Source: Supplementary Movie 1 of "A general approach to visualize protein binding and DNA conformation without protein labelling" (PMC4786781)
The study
The authors develop a single-molecule assay to follow unlabelled DNA-binding proteins on DNA in a microfluidic flow cell, using bacterial chromosome proteins as test cases. There are no cells: 20-kb double-stranded DNAs, sparsely labelled with Cy3 (about one dye per kilobase), are tethered at one end to a coated coverslip and stretched by buffer flow. Cy3 can become brighter when a protein sits within a few nanometres (protein-induced fluorescence enhancement); the labelled DNA also shows its own length.

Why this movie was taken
It is a validation of the assay with wild-type Spo0J (ParB) from Bacillus subtilis, flowed in unlabelled at 100 nM. Single panel, greyscale TIRF imaging of Cy3, a quarter of the field of view. Boxes (yellow in the caption) mark the DNAs analysed; sheared DNAs shorter than 20 kb appear as spots. Printed clock from -7.8 to 22.2 s, about 0.3 s per frame, played at 2× speed; time zero is defined as the start of protein association. Scale bar 5 µm.

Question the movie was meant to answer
Do the brightness and the length of individual DNAs change when Spo0J is introduced, and if so, when and how?

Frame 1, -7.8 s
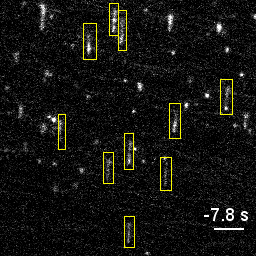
Each streak is a single 20-kb DNA, held to the coverslip at one end and drawn out by buffer flow against its own tendency to coil. Its roughly 20 Cy3 dyes report two things: their spread shows the DNA's extension, and their brightness can rise when a protein settles within a few nanometres. Spo0J, the *B. subtilis* ParB, will arrive unlabelled, so it can be seen only through its effect on the DNA. In the cell it gathers around parS sites and helps organise and segregate the chromosome origin. In other single-molecule work, Spo0J also bound DNA without parS and compacted it by bridging separate segments into loops (PMC4333373). The experiment therefore asks whether binding brightens the DNA, and whether bridging then shortens it.

At -7.8 s, before the defined start of association, the ten boxed DNAs are dim, aligned and extended about 3.3–4.8 µm, against about 6.8 µm expected for fully straight 20-kb DNA. That leaves slack that thermal motion keeps coiled, though a faint, fluctuating free end may also be lost in the noise. Several DNAs are brighter toward their lower end, but a few, such as the one beside the left cluster, are brighter toward the upper. Flow and tethering are the same for all, so uneven labelling probably contributes. The compact spots are mostly sheared, shorter DNAs, so they should not be read as compacted molecules. This is the baseline for both readouts.

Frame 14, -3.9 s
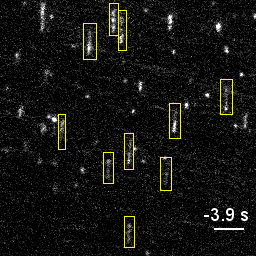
The DNAs show no sustained change over these 3.9 s: all ten boxed molecules stay extended to about the same length and dim, as expected before Spo0J association begins. Their grainy texture shifts from frame to frame without a trend. This is probably photon noise from so few dyes, plus thermal bending of the chain. A 20-kb DNA under flow should relax within a fraction of a second, so each exposure blurs many of its shapes.

The steadiness makes the baseline useful. The flow alone does not progressively shorten or brighten the DNA, and Cy3 shows no obvious bleaching. The brighter lower stretches persist in the same few molecules but are weak or absent in others under the same flow. Tension alone should affect all of them similarly, so molecule-specific labelling or height above the surface probably contributes.

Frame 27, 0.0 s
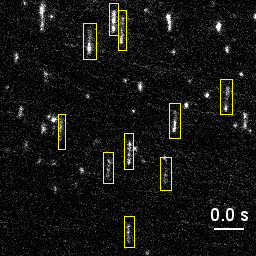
Spo0J has probably just begun to coat the DNAs. They stay at baseline until about -0.6 s, then several look brighter at 0.0 s while keeping their full extension. The gain is clearest in the central boxed molecule and the leftmost of the upper pair, at roughly 1.4 times baseline. The faintest boxed molecules barely change, and the typical boxed DNA is only about 1.2 times baseline. This is close to the flicker of a single frame, so the rise must persist to count. The isolated spots have not clearly risen either, but their own flicker could hide so small a gain, so they do not yet rule out a lamp or focus change.

In the central molecule the gain is spread along the DNA rather than growing from one point. This fits Spo0J landing at many sites without needing parS, with each protein enhancing only Cy3 dyes within a few nanometres. The unchanged length suggests that binding precedes compaction: too few proteins may be bound yet for bridges to hold loops against the flow.

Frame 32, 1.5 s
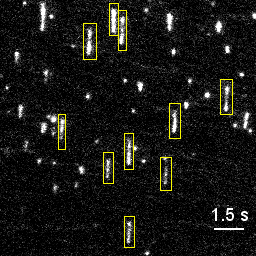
Spo0J is now probably accumulating along the whole population of DNAs: the rise first suspected at 0.0 s persists and builds over 1.5 s. All ten boxed molecules, including the faintest, pass 1.5 times baseline within about 0.6–0.9 s and reach about 2–2.5 times by 1.5 s. Each DNA brightens along most of its length. In the leftmost of the upper three, the formerly faint upper stretch fills in. This graded gain, with no spreading front, fits many independent landings near different Cy3 dyes, although about one dye per kilobase cannot reveal individual binding sites.

The DNAs keep their full extension, so binding is still running ahead of any bridging strong enough to pull them in against the flow.

The isolated spots brighten by about the same factor. As mostly sheared DNAs they should also bind Spo0J, so this is expected, but it means that they cannot serve as unresponsive controls. The background between molecules rises by only a few per cent, which argues against a brighter lamp. A focus change is harder to exclude from this movie alone.

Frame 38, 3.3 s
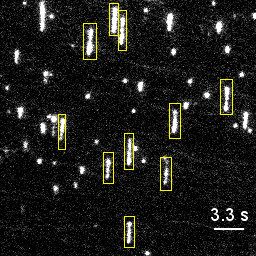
Spo0J is probably still loading onto the DNAs, which remain stretched. Over these 1.8 s the boxed molecules climb from about 2–2.5 to roughly 3–4 times their baseline, and in several the gain slows after about 2.7 s. Their broken texture fills into more continuous streaks, as expected if more dyes acquire a protein neighbour and each gives more photons. The lower-right DNA still looks faintest, but it started dimmest and has gained about as much as any, about fourfold. Its lower brightness therefore probably reflects fewer dyes or its height above the surface, not slower binding. Several unboxed streaks and spots gain too.

The gradual rise fits many binding events over seconds, though the Spo0J concentration in the channel may itself still be climbing. In bulk work, ParB raised Cy3 fluorescence about 2.5-fold at saturation (PMC4333373), so gains of this order are plausible for binding alone. The brightest molecules are near display saturation, so a plateau cannot be judged in them.

No DNA shortens beyond its frame-to-frame wobble. Flow tension probably still holds distant segments apart, and any bridges are too few or too short-range to retract the chain visibly.

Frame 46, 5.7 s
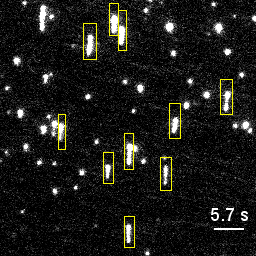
Spo0J is now probably bridging distant segments of DNA and reeling in the slack, so compaction follows the start of brightening by about 4 s. From roughly 4 s free ends begin to retreat, one DNA after another: the leftmost of the upper three shortens by about 1 µm, the lower-right one by almost as much, while the lowest loses only about 0.4 µm. The right one of the upper pair stays at full length until about 5 s and then retracts more than 1 µm within a second. Such uneven timing argues against a simple drop in flow. In the companion movie, the condensation-deficient mutant R82A (PMC6433461) brightens DNA two- to fourfold yet leaves it extended, so brightening alone does not shorten the molecule.

Upper ends retreat while lower ends stay put, so the lower end is the tether. Tension is lowest at the upper, free end, where loops should close most easily. The right-hand DNA accordingly has a bright knob there, with a thinner stretch toward the tether.

Several shorter, unboxed DNAs have already collapsed into near-round spots, probably because less drag, and so less tension, opposes their bridges.

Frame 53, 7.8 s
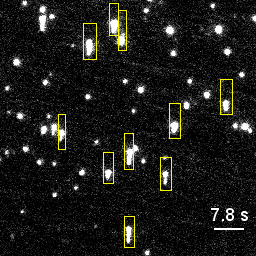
Spo0J is probably gathering each DNA into a compact cluster that starts at the free end and consumes the stretched remainder toward the tether. Upper ends keep retreating in successive frames while tethers hold still. The right-hand DNA and the right one of the upper pair each lose about 1.5 µm in these 2.1 s, the right-hand one to about 2.2 µm, and the leftmost of the upper three shortens from about 3.5 to 2.8 µm.

In the lower-right molecule, now down to about 2.5 µm, a bright head sits on a thin stalk, and the lowest has thickened at its free end. This fits low tension letting loops close there first. As the head absorbs DNA, less chain is left exposed to flow, so drag on the rest should fall and bridging can advance.

The pace differs strongly between molecules: the right-hand free end retreats at about 0.8 µm/s, while that of the lowest creeps at about 0.2 µm/s. Since both are nominally 20-kb DNAs in the same flow, the difference probably lies in how often productive bridges form. Crowding dyes into the head also concentrates light, so its brightness no longer reports binding alone.

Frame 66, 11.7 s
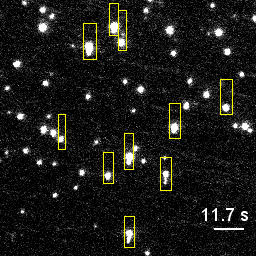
Spo0J has now probably drawn most of these DNAs into compact clusters close to their tethers, and compaction is slowing as the stretched DNA runs out. The right-hand molecule and the one beside the left cluster end as near-round spots about 1.1–1.5 µm long. That is close to the optical blur, so further condensation would go unseen. At upper left, an unboxed streak that had split into two clusters, so probably two overlapping DNAs, finishes the collapse of its lower part, from about 2.8 to 1.6 µm. Each free end moves upstream toward its tether, so bridging is still pulling DNA in against drag.

The molecules finish at different times. The central and lowest DNAs are still shrinking, from about 2.9 to 2.1–2.3 µm. The lowest now has a broad head on a narrower base and keeps retreating at a slow, steady pace, so its bridging is slow rather than blocked. The lower-right DNA nearly stalls, its head and thin stalk barely moving. Falling drag therefore does not guarantee that bridging advances, as I suggested earlier. Flow on the head may keep the stalk taut, or the DNA may be stuck to the surface.

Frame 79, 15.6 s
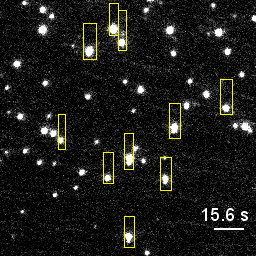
Spo0J is probably completing compaction in the slower molecules, while the DNAs that had already collapsed stay compact. The lower-right DNA resumes shortening: its head moves toward the tether mostly within the first second or so, then creeps on, and the stalk has nearly vanished by 15.6 s (about 2.4 to 1.8 µm). Its stall was therefore a pause, which makes permanent sticking to the surface, one of my earlier suggestions, unlikely. A transient attachment, or too few productive bridges against the flow, could still explain it.

The lowest DNA and the leftmost of the upper three also retract, to about 1.7 and 1.9 µm, while the central one changes little. The right-hand DNA and the one beside the left cluster stay near-round, with no re-extension. Under continued flow, this suggests that enough bridges persist, or re-form as they break, to hold the loops. Exchange of individual Spo0J proteins would be invisible here, as would further tightening below the optical blur.

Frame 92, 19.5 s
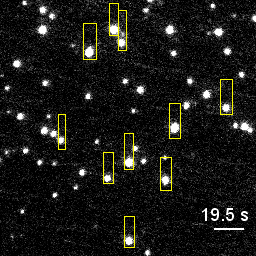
Spo0J has now probably pulled in the last visible slack, so all ten boxed DNAs end as compact clusters near their tethers. The two stragglers finish at different moments. The lowest DNA's head settles onto its base mostly by about 17 s (1.8 to 1.5 µm), and the central molecule's free end retracts mainly between 17 and 18 s (about 2.2 to 1.7 µm). The lower-right DNA and the leftmost of the upper three only round up slightly.

The ten DNAs brightened within about 0.3 s of one another, yet they reached near-complete compaction at times spread from about 8 to 18 s. Arrival of protein therefore cannot set the finishing time. Bridging probably depends on chance loop contacts and local tension as well as on bound protein, although surface contacts could also hold some molecules back.

After about 18 s the clusters hold steady, with no visible re-extension under flow. This plateau marks the end of resolvable shortening; Spo0J may still be binding, exchanging or tightening the DNA below the optical blur.

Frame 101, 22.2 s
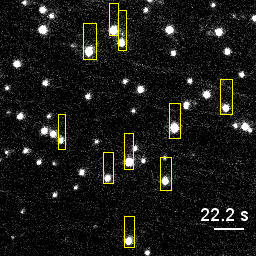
Spo0J is holding the DNAs in their compacted state. Over these last 2.7 s none of the ten boxed molecules changes beyond flicker: the clusters keep their places near the tethers and show no re-extension. In one of the upper three, a faint speck persists beyond the cluster on the free-end side. It could be a small uncompacted tail or an unrelated short DNA, so compaction there may not be quite complete.

Across the movie, brightness rises first, from about 0 s, and length falls from about 4.2 s, with most shortening over by 18 s. This order fits Spo0J loading along the DNA and then bridging it from the low-tension free end. The lag probably reflects the time needed to accumulate enough protein for bridges to outcompete flow. Protein was not washed out here, so the steady state cannot distinguish long-lived bridges from bridges that continually re-form, nor show whether compaction is reversible.

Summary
Each streak is one 20-kb DNA, tethered at its lower end and held out by flow against its tendency to coil. Until about -0.6 s the ten boxed DNAs stay dim and extended (about 3.3–4.8 µm). At 0.0 s several brighten slightly, and by 1.5 s all ten are about 2–2.5 times brighter, along most of their length and without shortening. By 3.3 s the gain is roughly 3–4 times and slowing. Spo0J is probably landing at many sites and enhancing nearby Cy3. From about 4 s, with onsets spread to nearly 6 s, the free ends retreat toward the tethers. Spo0J is probably now bridging distant segments, starting where tension is lowest, so that heads form at the free ends of several DNAs and take up the remaining stretched DNA. Most DNAs are compact by about 12 s, while stragglers finish between 15 and 18 s. The clusters then hold steady under flow to 22.2 s. Spo0J is never seen directly, so loading and bridging are inferred from the DNA, supported by other work showing that Spo0J bridges DNA without parS (PMC4333373).

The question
Yes: both change, in sequence. Compared with -7.8 s, the DNAs at 1.5 s are brighter but equally long, so the first rise cannot come from dyes crowding together during compaction. At 5.7 s most are shortening, and at 15.6 and 22.2 s they are mostly compact spots. In the companion movie, the condensation-deficient mutant R82A (PMC6433461) brightens DNA about two- to fourfold, levels off within about 4–5 s and leaves it extended to 20 s. Brightening and shortening are therefore separable, and shortening needs something R82A lacks, probably bridging. The movie answers clearly whether, when and in what order brightness and length change. It answers only partly how. Display saturation hides the brightness plateau in most DNAs, and later brightness mixes enhancement with dye crowding. No buffer-only switch is shown, so a focus contribution to the brightening is not fully excluded. Bridging itself is not resolved, and compaction below the optical blur would go unseen.

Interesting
1. Compaction starts at the free end. By 5.7 s the right-hand DNA has a head there and a thinner stretch toward its tether. Low tension probably favours loop closure; in other work ParB condensed DNA held at 0.2 pN but not at 1 pN (PMC6433461). I am fairly sure of the pattern, less of the cause. Test: vary flow rate, or tether both ends at set extensions.

2. Shorter DNAs finish collapsing first. Five short unboxed streaks start to retract at about the same time as the 20-kb DNAs, but reach near-full compaction by about 6–9 s, against 8–18 s. Lower drag could let fewer bridges win. I am moderately sure of the timing but not the cause, because their lengths and attachments are unknown and a short DNA needs less retraction to look round. Test: use defined lengths at matched tension, wild type against R82A.

3. Timing is uneven between molecules. All ten brighten within about 0.3 s of one another, yet their compaction ends up to 10 s apart. The right-hand DNA retracts at about 0.8 µm/s, the lowest creeps at about 0.2 µm/s, and the lower-right one pauces around 8–12 s, then resumes. Bridging may need chance contacts as well as enough bound protein, but transient sticking could mimic this. I am unsure, with only ten molecules. Test: titrate Spo0J, vary surface passivation and measure lag and pause distributions.

